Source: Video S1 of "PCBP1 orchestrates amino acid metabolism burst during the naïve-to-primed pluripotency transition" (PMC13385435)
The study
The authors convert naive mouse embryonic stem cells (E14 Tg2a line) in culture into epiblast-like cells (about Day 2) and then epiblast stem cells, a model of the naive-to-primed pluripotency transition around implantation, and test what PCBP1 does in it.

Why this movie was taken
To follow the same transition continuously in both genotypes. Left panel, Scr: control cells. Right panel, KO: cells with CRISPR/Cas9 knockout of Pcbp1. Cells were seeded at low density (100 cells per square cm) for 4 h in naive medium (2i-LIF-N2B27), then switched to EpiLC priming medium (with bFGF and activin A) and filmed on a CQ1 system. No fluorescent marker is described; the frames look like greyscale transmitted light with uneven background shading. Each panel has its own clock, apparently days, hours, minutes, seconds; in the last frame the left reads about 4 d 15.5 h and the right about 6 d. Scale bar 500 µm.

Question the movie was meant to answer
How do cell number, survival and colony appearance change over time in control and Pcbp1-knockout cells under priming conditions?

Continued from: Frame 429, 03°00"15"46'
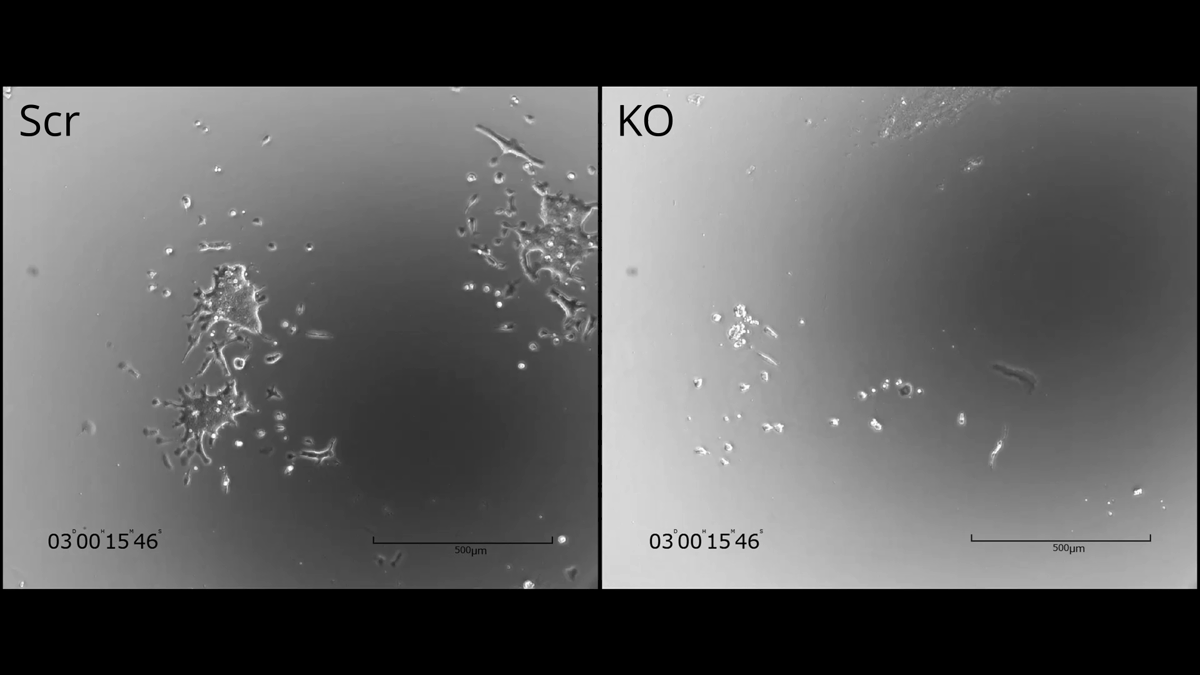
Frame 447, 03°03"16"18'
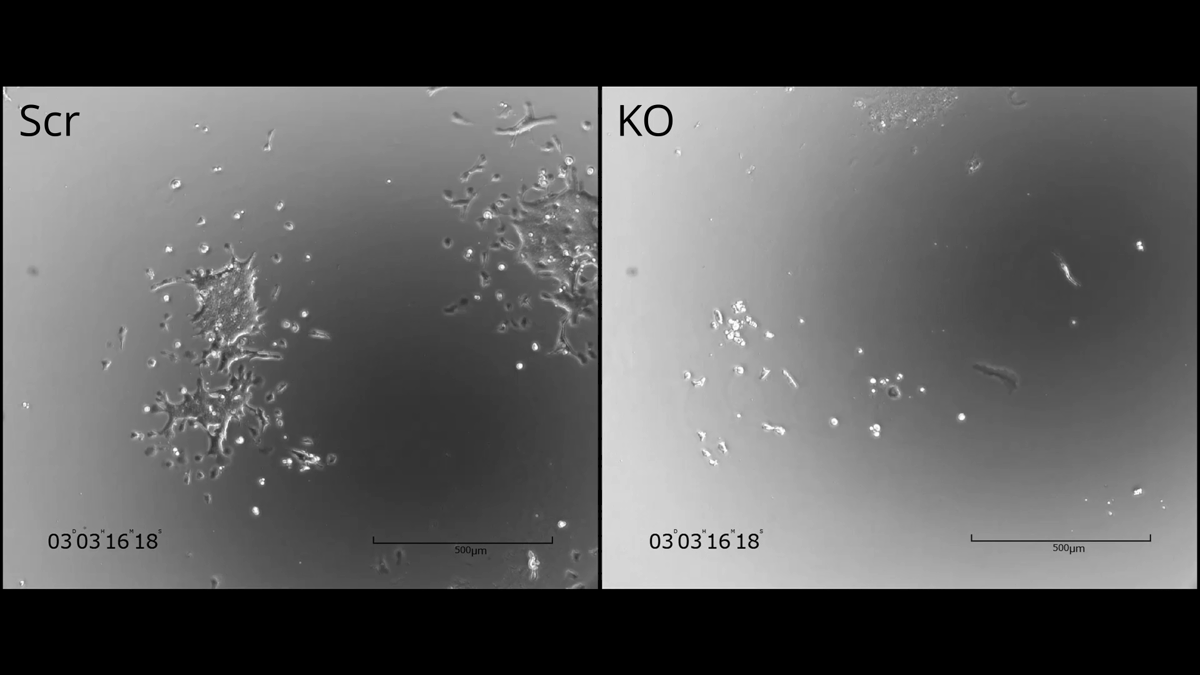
Control clones are reshaping and rejoining by dynamic contact rather than simply widening. Over the first 80 minutes the upper clone draws in its lower tails and becomes a compact, many-sided sheet, probably through actomyosin tension carried across cell contacts. From about 3 d 1.5 h, cells at its base stretch into the gap and nearly reconnect it to the lower clone, which opens from a compact body with a smooth, concave rim into a branched network. An isolated forked cell to their left becomes compact by 3 d 2.3 h, rounds brightly, and is two cells by about 3 d 3 h, best explained by mitosis. The right-hand clone does both things at once: its flat core widens from about 155 to 220 µm within the field while cells scatter from its margin.

Knockout cells show no clear net growth, although at least one isolated cell at the left rounds, becomes two-lobed and then separates into bodies lying in a line, a probable division. The beaded group loses its arms and ends as rounded bodies, while several cells below it elongate and the central group stays rounded. Survival, protrusion and occasional division therefore persist without colony building. The bright elongated object keeps drifting and turning, and the shifting granular patch at the upper edge is probably loose material too, not a colony.

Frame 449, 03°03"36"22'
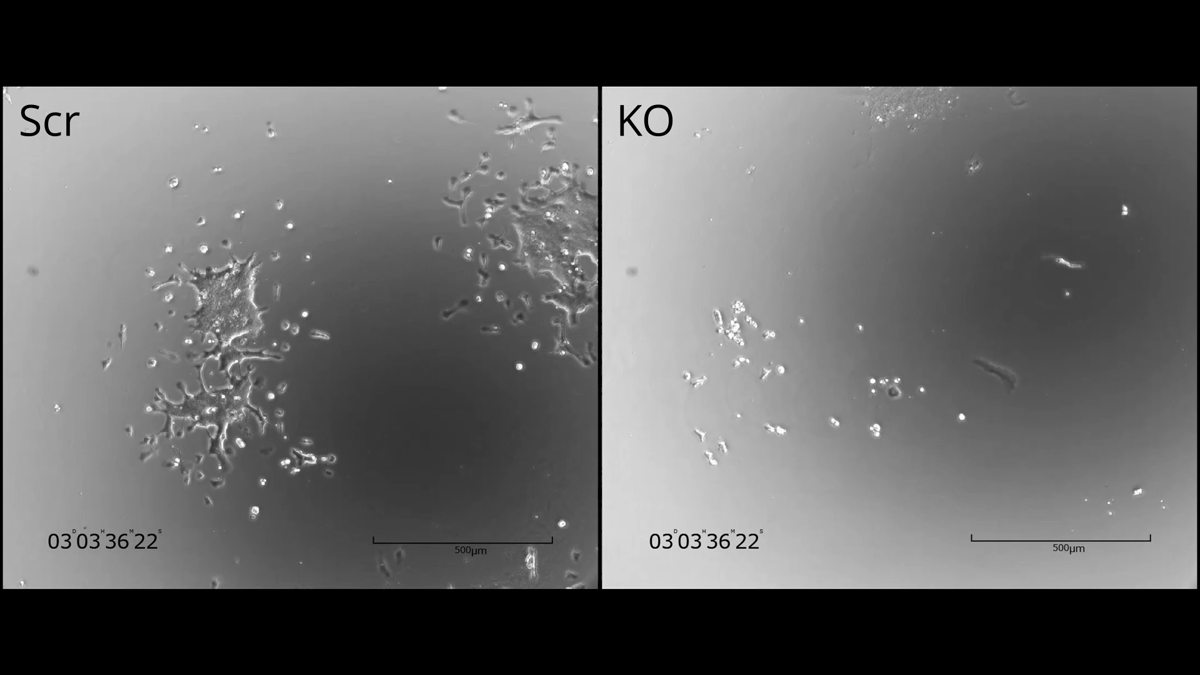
Control clones complete the connection they had nearly made. Within 20 minutes, cells from both sides stretch into a continuous arm around the left of the gap, so the two sheets now enclose a small cell-free space. Actin-driven protrusion followed by new cell–cell contact would explain this, supporting dynamic rejoining over growth alone. Contacts also break: the long arm left of the upper clone detaches as a separate cell, and another cell comes free above its top edge. A round cell near the clone's lower left is followed by a two-lobed body about 30 µm away, a possible mitosis, though its identity is uncertain. High above the clone, a spindle cell becomes compact, through retraction or early mitosis.

Knockout cells show rapid shape change without clear net gain. The beaded group again extends short arms, while two elongated cells just below it become shorter or rounder. Division preparation, retraction and stress all remain possible; the central group stays rounded.

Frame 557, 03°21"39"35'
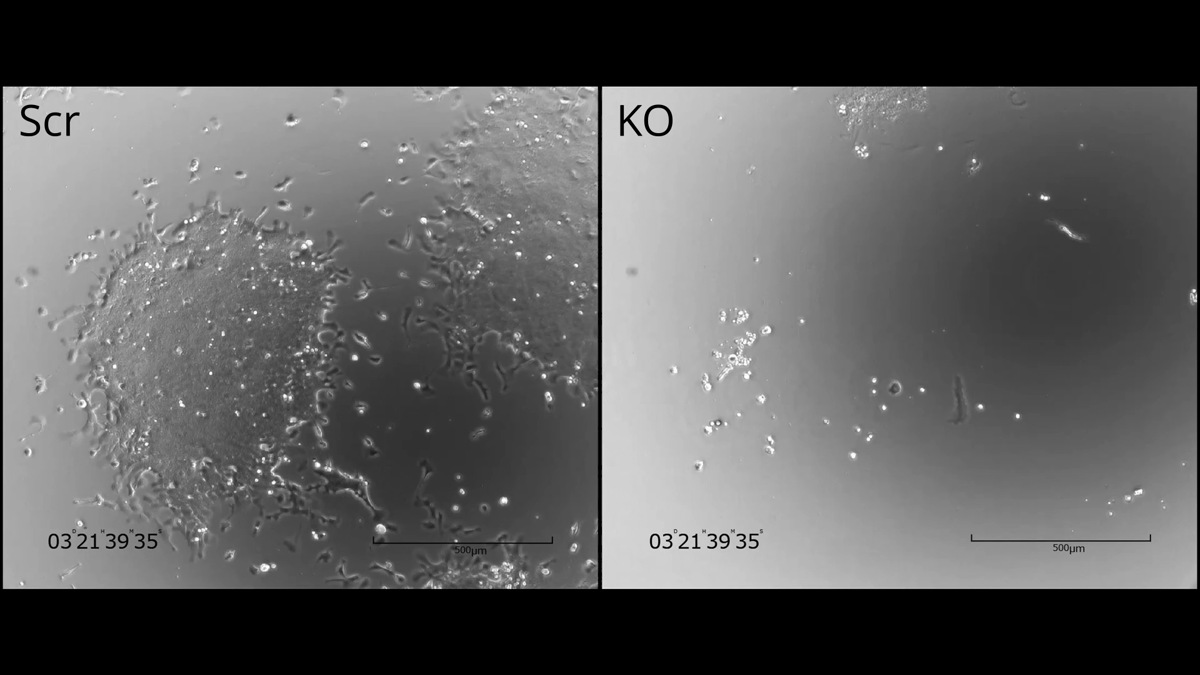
Control clones fuse and make their largest gain in area so far. By about 3 d 9.5 h the gap between the two left-hand clones has closed, and by 3 d 21.7 h they form one sheet roughly 700 µm wide. Smooth, concave rims appear along its sides and later fill in, suggesting actomyosin tension bridging anchored cells before the bays close; in other epithelia, contractile actin cables do this at concave gap edges (PMC4309897). The continuous left-hand sheet grows several-fold in 18 h, but cell-covered area across the whole field rises only about 2.3-fold, roughly one doubling and proportionally no faster than before. Division can therefore supply the cells, while flattening and uptake of satellite cells turn scattered clones into a sheet. The right-hand clone also becomes continuous, while spiky cells still leave both margins. Bright bodies on the sheets could be mitotic, dying or loose cells.

Knockout cells persist with almost no growth, covered area rising only about a tenth. The beaded group breaks into irregular clusters, cells below it elongate around 3 d 18.7 h and then round, and several small, bright central bodies hold exactly the same places for many hours without extending, so they may be dead. The granular patch at the upper edge keeps shifting and changing outline, gathering bright bodies, which fits loose material collecting there better than a colony margin.

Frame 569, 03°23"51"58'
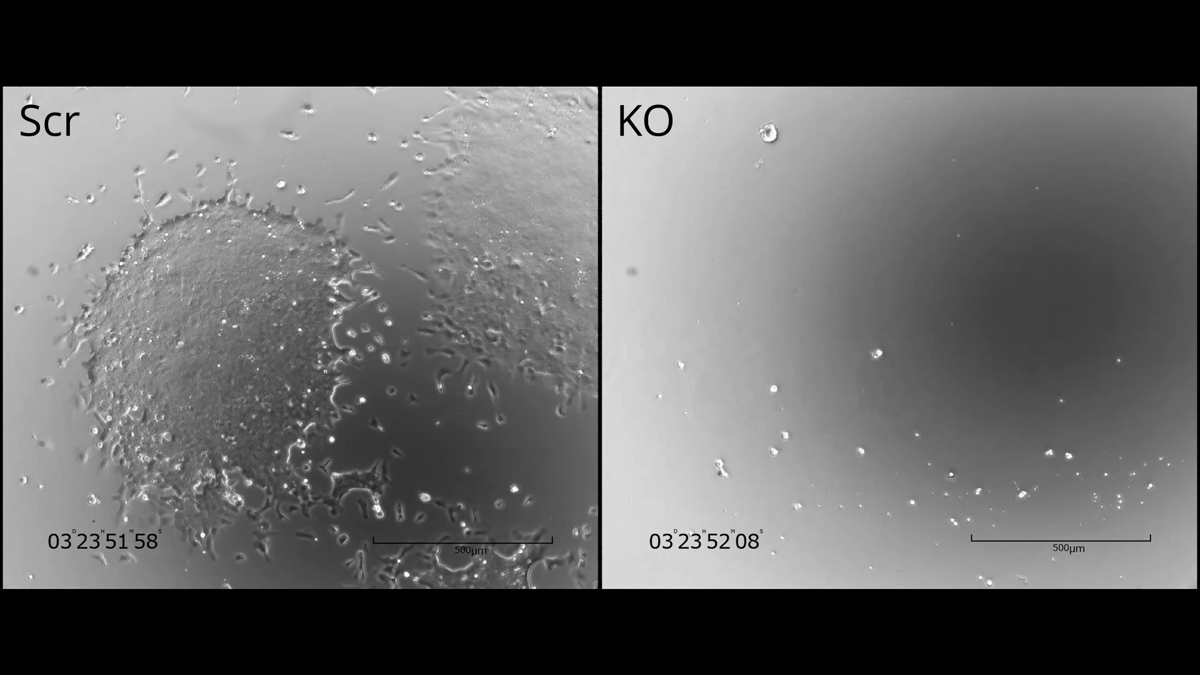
The second apparent medium change, near 96 h, separates firmly anchored control sheets from weakly held knockout cells. Until 3 d 23.0 h the knockout's beaded and central groups barely change; by 3 d 23.5 h both are gone. Both wells show the same displacement, about 65 µm at first and 30 µm by the end, and a fixed speck plus about six scattered knockout cells keep their relative places, so this is the same knockout field and the groups really detached, presumably in the flow. Weak integrin adhesion or poor health probably predisposed them, while the survivors show that single cells and pairs could hold on. Detachment is not proof of death. A ragged aggregate about 80 µm across, absent before, lies in the knockout field at 3 d 23.5 h, has been carried nearly 400 µm by 3 d 23.9 h and ends near the upper edge. The granular patch also vanishes, as it did at 48 h, which marks it as loose material.

Control sheets keep nearly all their area and their integrity. Many bright bodies clear from their surface, showing that many were loose, probably dead or shed, cells. The left-hand sheet's upper rim smooths while neighbouring cells shorten or round, suggesting a milder repeat of the 48 h actomyosin contraction.

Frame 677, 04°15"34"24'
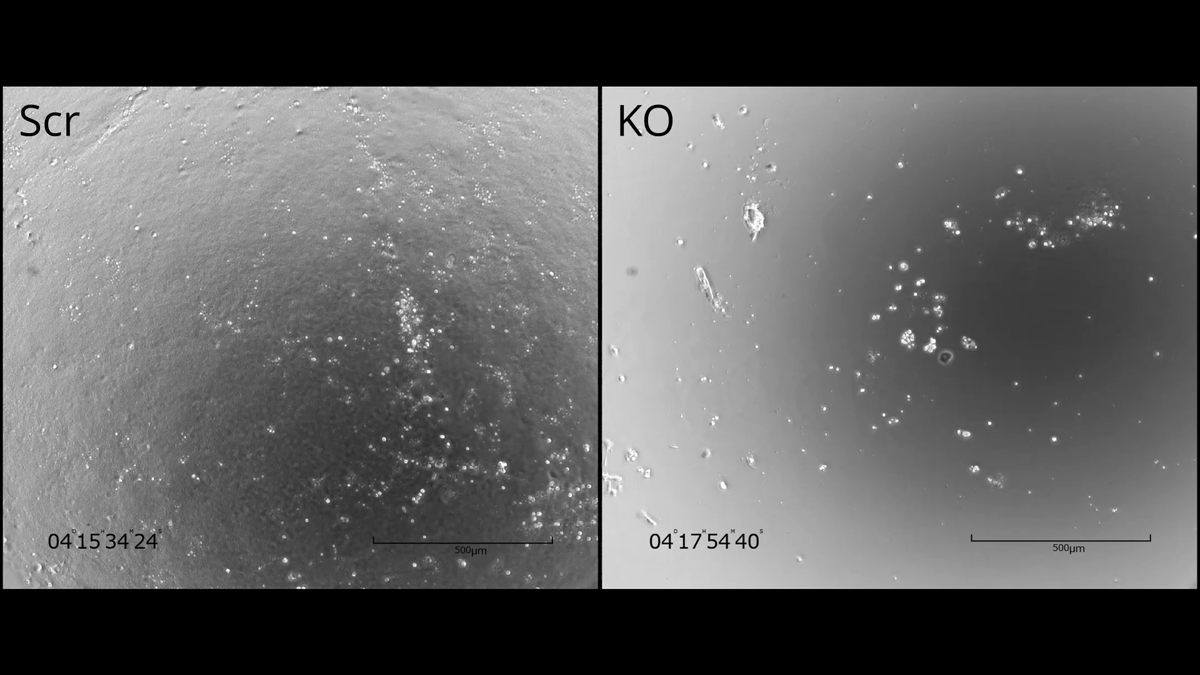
Control sheets finish closing their gaps and become one near-continuous epithelial-like layer. The upper seam narrows and meets by about 4 d 6 h, and the lower right gap is gone by about 4 d 11 h. Division, flattening and migration of free-edge cells into the gaps probably all contribute, with cadherin contacts then joining the fronts. From about 4 d 10 h, rounded bodies collect along the old seam, in clusters that persist. Crowding-driven extrusion or death, or loose cells settling there, fits better than brief mitotic rounding, so local loss coexists with net expansion.

Knockout cells, shown about 2 h later in this frame, form no sheet. Rounded bodies stream in from the lower margin and gather centrally, where they keep rearranging and stay mostly round; collecting loose cells explains this better than growth. The ragged aggregate that came to rest near the upper edge at the 96 h disturbance behaves differently. It keeps its place for about 9 h, sprouts processes from about 4 d 9 h, lengthens to roughly 290 µm, then compacts, so knockout cells that had been afloat can reattach and protrude. A second elongated body drifts in at about 4 d 11.6 h and settles below it. An elongated cell at the lower left that survived the disturbance stretches to over 100 µm by about 4 d 2 h, then rounds.

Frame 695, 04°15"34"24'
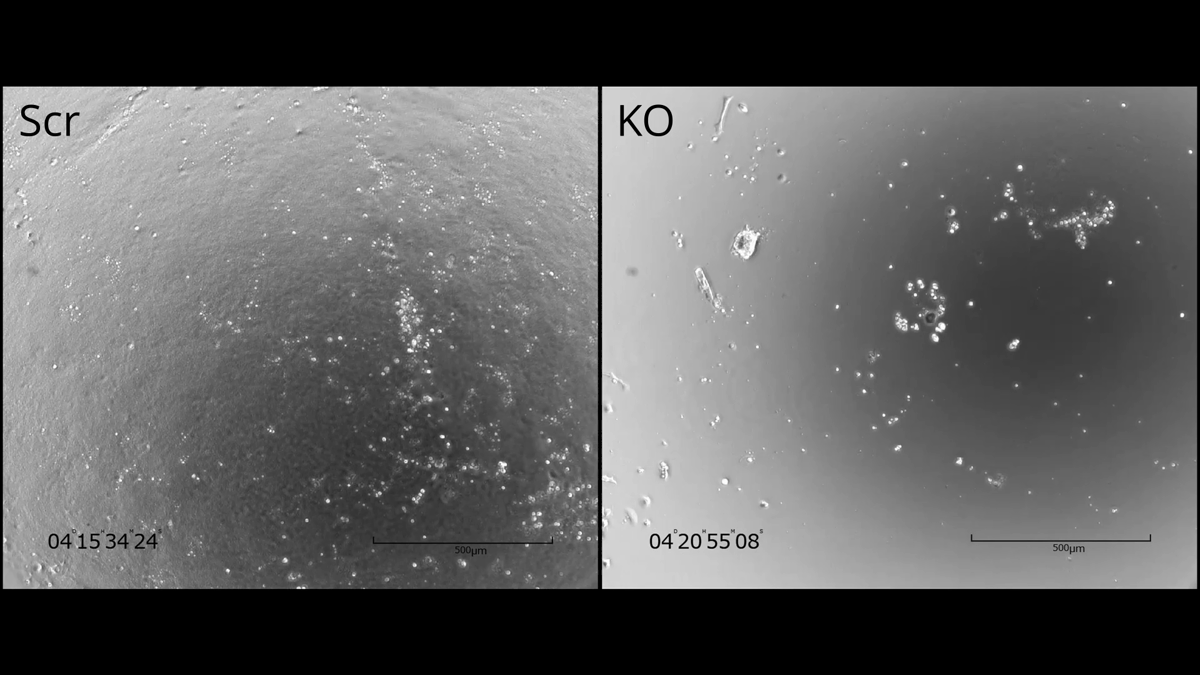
Knockout cells gather into looser or tighter clumps over these 3 h without building any spread colony. The central group of rounded bodies contracts from roughly 250 to 160 µm across, with its berry-like clusters shifting tens of micrometres between views and ending as a ring. The upper right bodies likewise join into a branched clump. Tiny bodies below the central group stay fixed throughout, so the whole field is not moving; the likeliest cause is weakly held cells being carried by gentle medium flow and sticking on contact, through surviving cadherins or, if dying, released DNA. The fixed bodies neither spread nor clearly divide, suggesting arrested or dead cells.

The ragged upper left body retracts its lower tail, rounds up and ends about 80 µm lower, leaving small residues where it had been, through contraction or passive rolling. The elongated body below it stays in place.

The control record has stopped at 4 d 15.5 h, so its unchanged sheet says nothing about later behaviour.

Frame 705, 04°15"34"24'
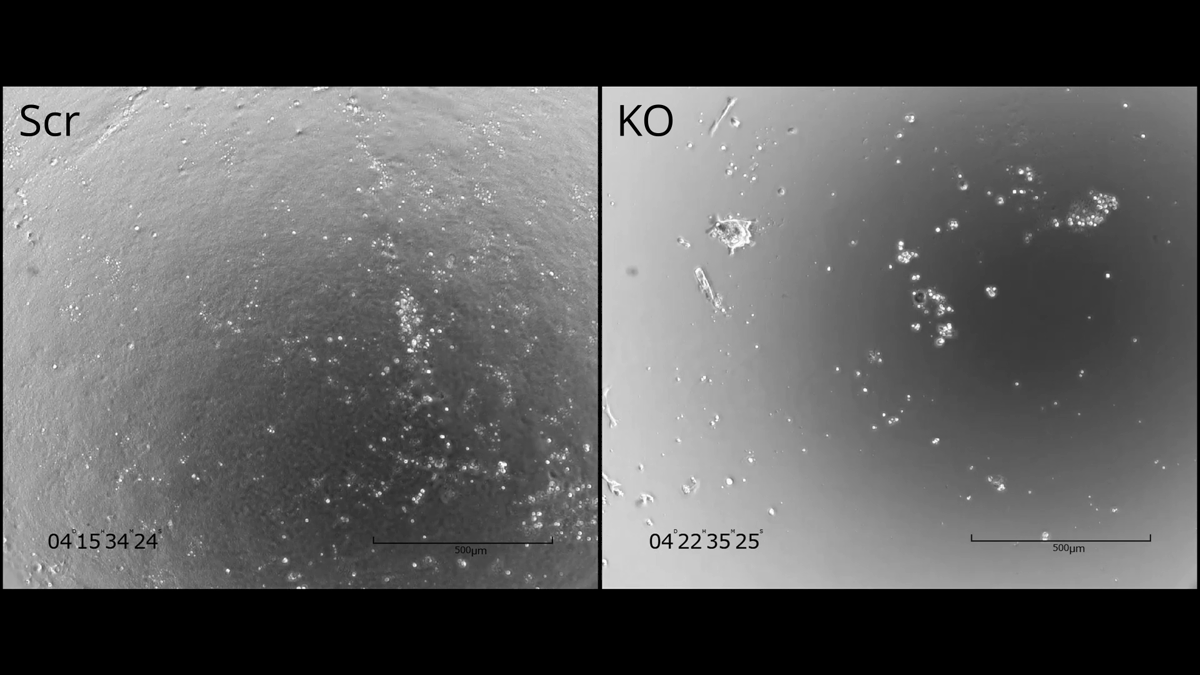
At least one knockout group is still alive and anchored. Over these 100 minutes, the upper left body that had just rounded re-extends, first with one pointed process after about 20 to 60 minutes, then with spikes along its left and lower edges, widening from about 80 to 130 µm. It stays almost in place while doing so, and small residues beside it barely move. Actin-driven protrusion and renewed integrin adhesion explain this better than flow, so its earlier rounding was probably contraction, not the passive rolling I left open. Spreading this fast is shape change, not growth. The elongated body just below hardly changes.

The central ring opens within 20 minutes and ends as separate clumps, while the upper right strand folds into a denser mass about 150 µm across. Nearby fixed bodies keep their places, which again fits loose cells rearranged by gentle flow and sticking weakly, without building a colony.

The control record remains stopped.

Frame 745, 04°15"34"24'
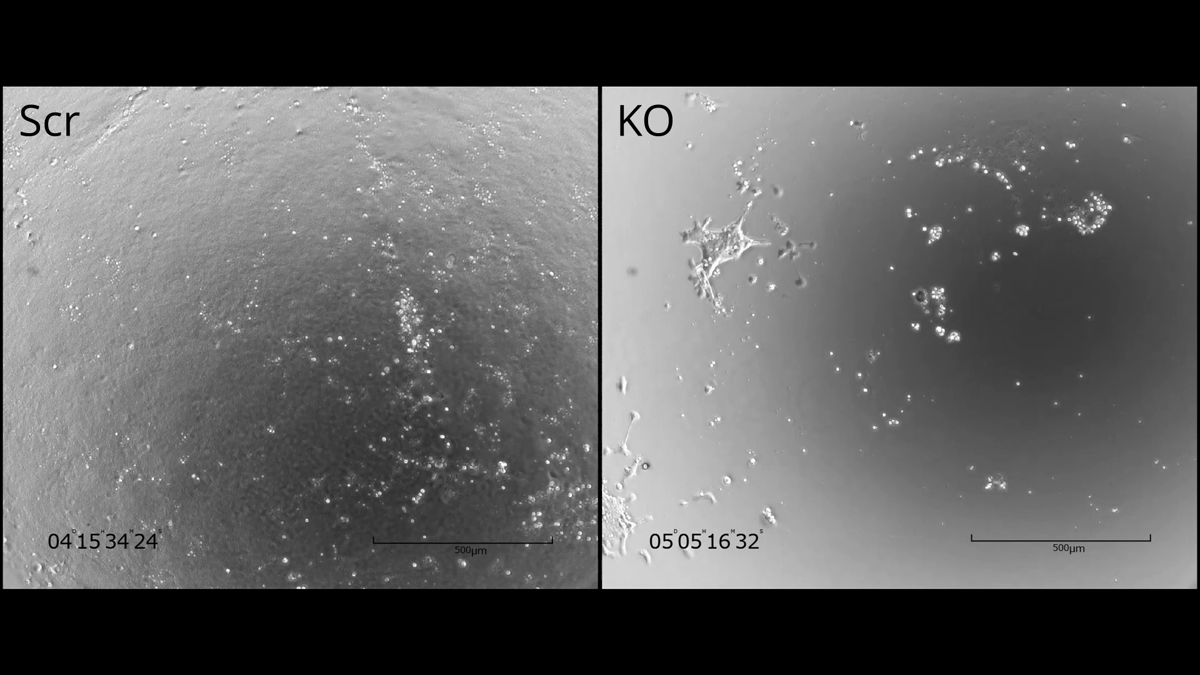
At least one knockout clone is now building a spread colony, so failure to form one is not absolute. Over 6.7 h, the upper left group lengthens its spikes into broad arms by about 5 d 2 h, flattens to roughly 230 µm across from 130 µm, and by 5 d 5 h has joined the elongated body below it. Actin-driven spreading on renewed adhesion, then merging, probably explains most of this; division may add cells, but no mitosis can be followed. Small bodies accumulate to its right from about 5 d 3 h, either shed from its edge or settled there.

Cells also thicken along the lower left border, probably a second colony entering the field. A granular patch gathers again near the upper edge, inside the field, as bright bodies arrange themselves around it in an arc. It assembles and shifts with those drifting bodies, so loose debris explains it better than a colony margin.

The rounded clumps still rearrange without spreading. Survival therefore differs sharply between knockout groups, while the control record remains stopped.

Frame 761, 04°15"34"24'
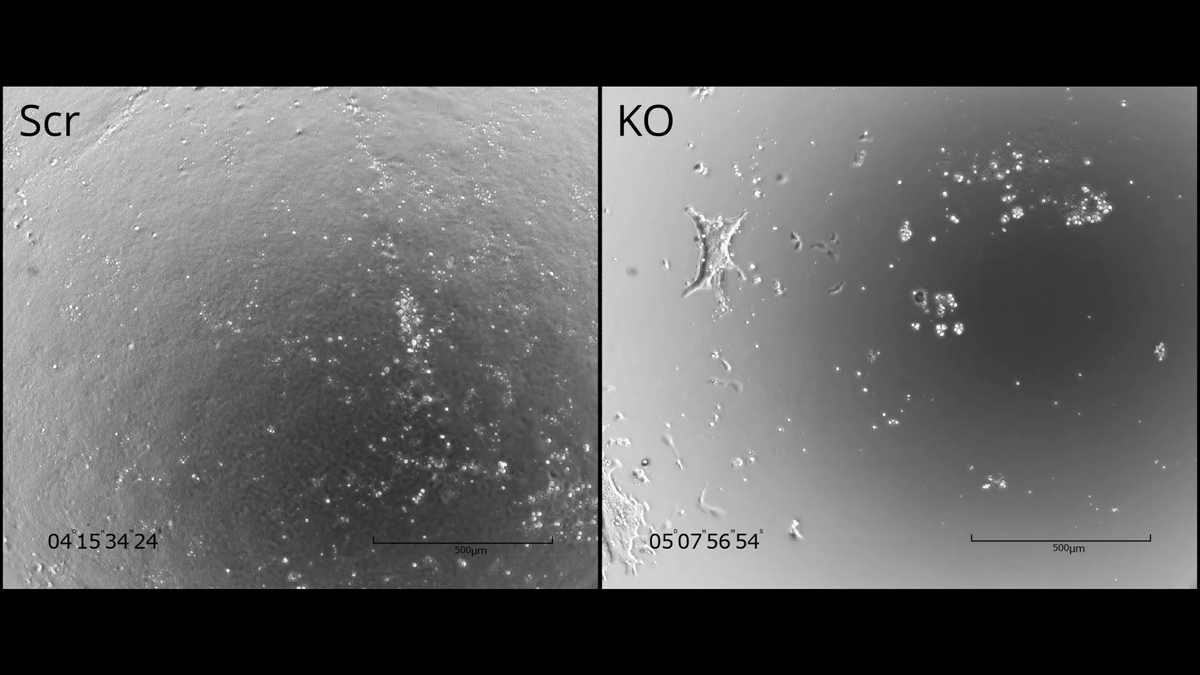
The anchored knockout clone now consolidates instead of growing. Over 2.7 h it withdraws its right-hand arm and many spikes, narrowing from about 230 to 170 µm by 5 d 6.6 h, then re-extends from a few corners into a four-cornered sheet with concave sides. Actomyosin tension pulling between a few strong adhesions, with load carried across cell contacts, probably shapes it, much as the control clones drew in around day 3. No mitosis can be followed.

The lower left colony reaches roughly 50 µm further into the field, with spindle cells beside it, supporting a live, spreading clone; spreading or migration could explain this without division.

A rounded clump appears beside the upper right mass at 5 d 5.9 h, possibly shed from it, then travels about 350 µm in 2 h while small bodies nearby stay fixed, so it is drifting. The other clumps rearrange without spreading. The control record remains stopped.

